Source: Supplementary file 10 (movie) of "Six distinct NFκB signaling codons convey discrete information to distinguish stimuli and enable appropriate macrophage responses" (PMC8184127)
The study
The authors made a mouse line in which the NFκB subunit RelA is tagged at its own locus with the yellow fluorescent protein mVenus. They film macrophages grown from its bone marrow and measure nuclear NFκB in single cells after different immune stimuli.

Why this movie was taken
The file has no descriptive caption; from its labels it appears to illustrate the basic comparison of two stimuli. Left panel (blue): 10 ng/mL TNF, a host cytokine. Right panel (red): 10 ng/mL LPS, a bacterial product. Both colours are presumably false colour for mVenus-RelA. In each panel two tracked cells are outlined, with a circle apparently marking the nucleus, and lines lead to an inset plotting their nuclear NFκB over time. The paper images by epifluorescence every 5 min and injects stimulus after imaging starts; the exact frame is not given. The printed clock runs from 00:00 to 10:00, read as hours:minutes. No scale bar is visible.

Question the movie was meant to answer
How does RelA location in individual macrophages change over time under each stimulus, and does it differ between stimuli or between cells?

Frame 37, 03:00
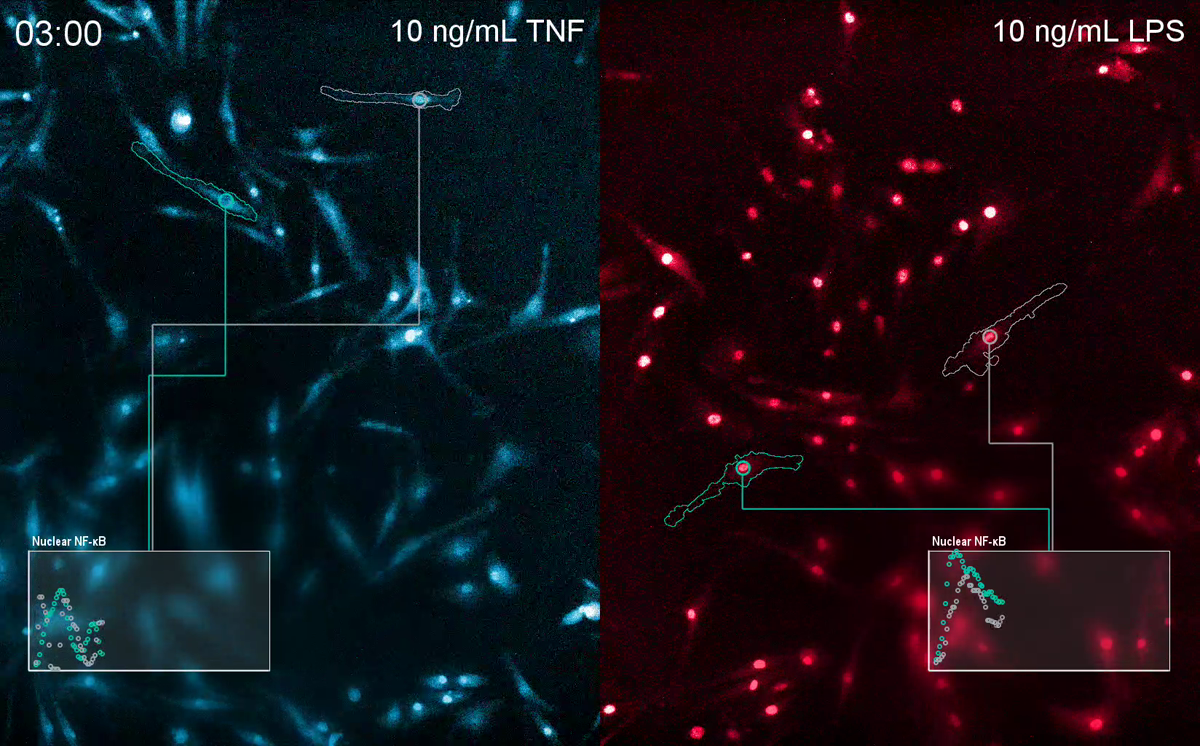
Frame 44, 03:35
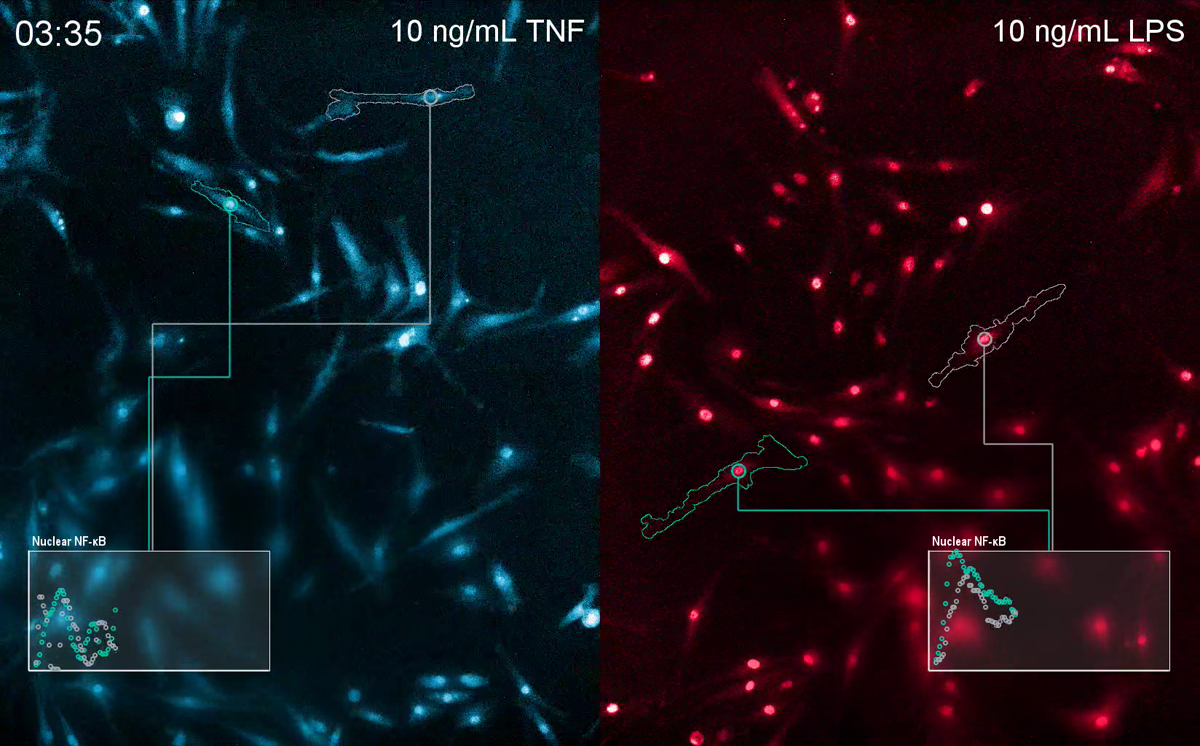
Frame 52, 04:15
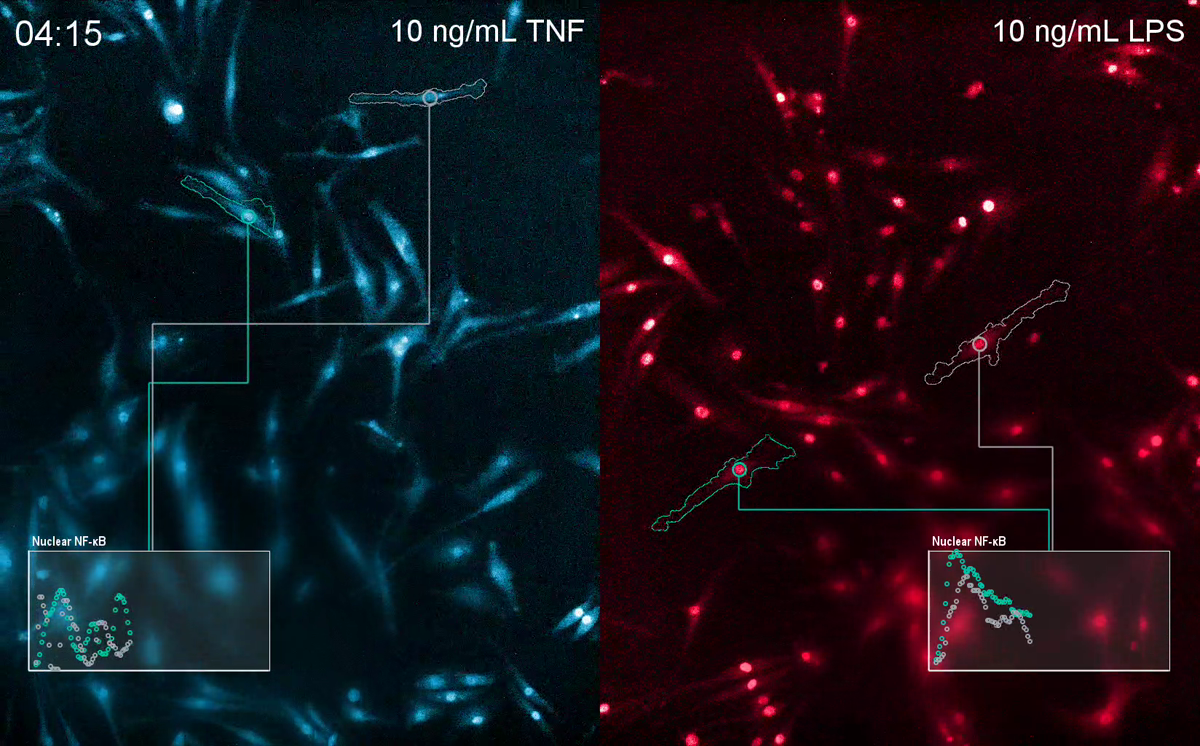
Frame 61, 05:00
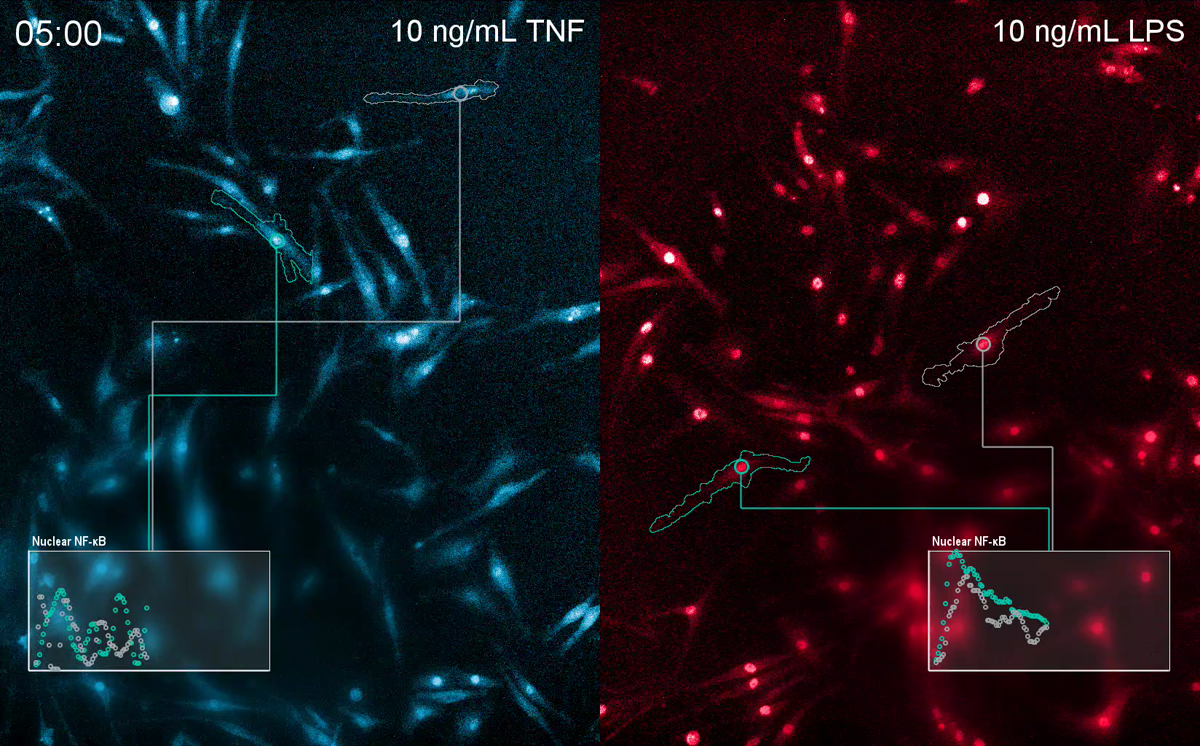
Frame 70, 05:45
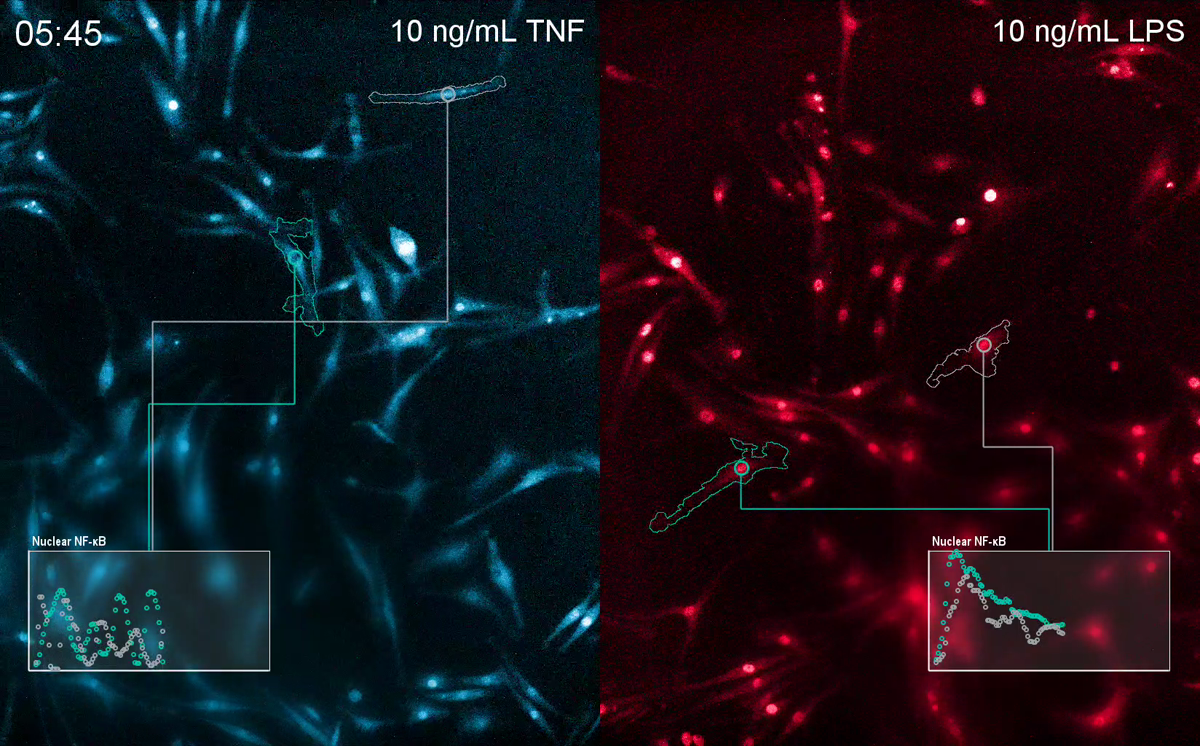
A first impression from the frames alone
A trailing neighbour appears to pulse in phase with a tracked TNF cell for three cycles in a row. The trailing cell's nucleus is bright at 02:30-02:50 and dim by 03:00, bright at 03:40-04:00 and dim at 04:15, then bright at 05:05-05:25 and dim by 05:40. The tracked cell has its second, third and fourth pulses at almost the same times, while the other tracked TNF cell is out of step. The notes treated single alignments as chance, but three matched cycles in cells that also move together are harder to dismiss. Possible causes (inference): they are sisters that inherited similar IκBα, A20 and receptor levels; they are coupled by contact or by a short-range secreted factor; or two oscillators with similar periods started together. The trailing cell has no plotted trace and its identity is inferred from a continuous path.

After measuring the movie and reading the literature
Two cells pulse together, cause unproven, possibly chance
Two macrophages moving along the same route after TNF do switch NFκB on at nearly the same times three times in a row, but one cell seven times further away matches almost as well and four other nearby cells do not, so this one pair is no evidence that neighbours synchronise each other.

First, what cannot be tested: whether these two cells are relatives, or influence each other. The film starts too late for lineage, has no perturbation and no sister movie.

After TNF, NFκB enters and leaves a macrophage nucleus about every 75-100 minutes. The first reader saw a trailing macrophage whose nucleus lit up with a tracked one for three cycles, and proposed kinship, coupling, or two similar clocks started together.

The sighting is right, for one pair and three of three pulses. The trailing cell is followed without a gap from frame 16 until it rounds for division at frame 80. Its pulses begin at frames 29.2, 44.4 and 61.4; the tracked cell's at 31.4, 43.7 and 60.7. Correlation is 0.78-0.88 depending on the window. My readout reproduces the authors' plotted trace for the tracked cell at r = 0.97, and dark nuclei between pulses are visible, so this is translocation rather than focus.

Nearness is not a reliable predictor. One cell about 550 px away begins its pulses at 29.6, 42.5 and 60.6, within two frames of both. Of five cells averaging under 110 px from the tracked cell, only the trailing one is in phase; the other four have r from -0.48 to 0.13. Across 171 pairs of 19 cells, distance does not predict phase similarity (rho 0.10, P = 0.20). Simulated independent clocks with an assumed 10-20% spread match three pulses within two frames in 2-12% of pairs.

Against chance: this pair ranks first of 171; only 3 of 171 reach r 0.7; over the longer window the distant cell's match falls to 0.76 and 0.62; and another three-pulse cell, c12, correlates only 0.57 and 0.37. So kinship stays open. Two of two sister pairs born on camera look alike early, though division itself resets both, and published daughter cells respond alike to TNF pulses (PMC4935804). The trailing cell divides near 06:35-07:15 and the tracked one not by 10:00, weakly against sisters.

The paper states that TNF oscillations rapidly desynchronise and plots the population (Fig. 1C; S1F, S1H). I found no neighbour or lineage analysis, but did not open Figs 3-6 or the panels of S2-S7.

Verdict: real alignment in one pair, cause unproven; my estimate is 62% chance after a common start, 28% kinship, 6% coupling, 4% artefact. Scored low.

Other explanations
Related cells (sisters or cousins) with inherited feedback levels: about 28%; untested. For: the pair's top rank; 2 of 2 sister pairs born on camera are alike early (c3-c4 r = 0.77, frames 11-45; c5-c6 r = 0.64, frames 24-60), although division also resets both at once and c3-c4 peaks later drift; PMC4935804 reports alike daughter responses in about 85% of 56 pairs. Against: the trailing cell enters mitosis at 06:35 while the tracked cell is undivided at 10:00, weak because sister cycle times vary; c30 matches almost as well without proximity (its lineage is unknown too).
Contact or short-range secreted coupling: about 6%; untested by any perturbation. Against: 4 of 5 near cells not in phase, no distance effect, and the nuclei were about 117-121 px apart at the first matched pulse. In frames 28-50, c3 at 35 px (r -0.64) and c4 at 64 px (-0.83) were anti-phase, but they are newly divided cells, so weak controls. For: the two cell bodies lie against each other by their processes from about frame 29.
Tracking, focus or display artefact: about 4%. Against: continuous path, and other cells are dim while this one is bright in the same frames.

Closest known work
Nearest: PMC4935804 (opened, passages): about 85% of 56 daughter pairs give alike responses to two TNF pulses. Same: inherited response state. Different: pulsed TNF, IκBα-eGFP reporter, known lineage, no free-running phase. Left as new: only an unproven hint that a pair stays in phase under steady TNF.
PMC8184127 (opened, source): same cells; oscillations start together and desynchronise; no pair analysis found.
PMC4798970 (opened, passages): fibroblasts synchronise while TNF is pulsed and lose it fast; no neighbour pairs in the passages read.
PMC2747007 (opened, passages): asynchronous oscillations under 10 ng/mL TNF; 15% frequency spread used in an illustration.
PMC3942427 (opened, passages): first response synchronous at high TNF, then heterogeneous.
PMC4869934 (opened, passages): cell-cycle phase changes NFκB response; no sister phase data found.
PMC3694842 (listing only): not opened.

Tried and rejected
First automatic tracker jumped to printed text; masked and re-run. The c1 and c12 tracks needed hand anchors. c3/c4 tracks merge onto other cells after about frame 55-60 and were used only before that. Late in the movie the two plotted TNF cells, 232 px apart, show near-coincident inset peaks around frames 85, 99 and 113-116, but their frame-by-frame r is only 0.35 with gaps in the grey readout, so this is not used as support. Tracks c10, c18, c22, c24, c25, c28, c31 were seen only as small strips and some are out of focus. The 19 cells were chosen by me, not at random. The anti-phase of newly divided c3-c6 was downgraded as evidence, because division resets phase.

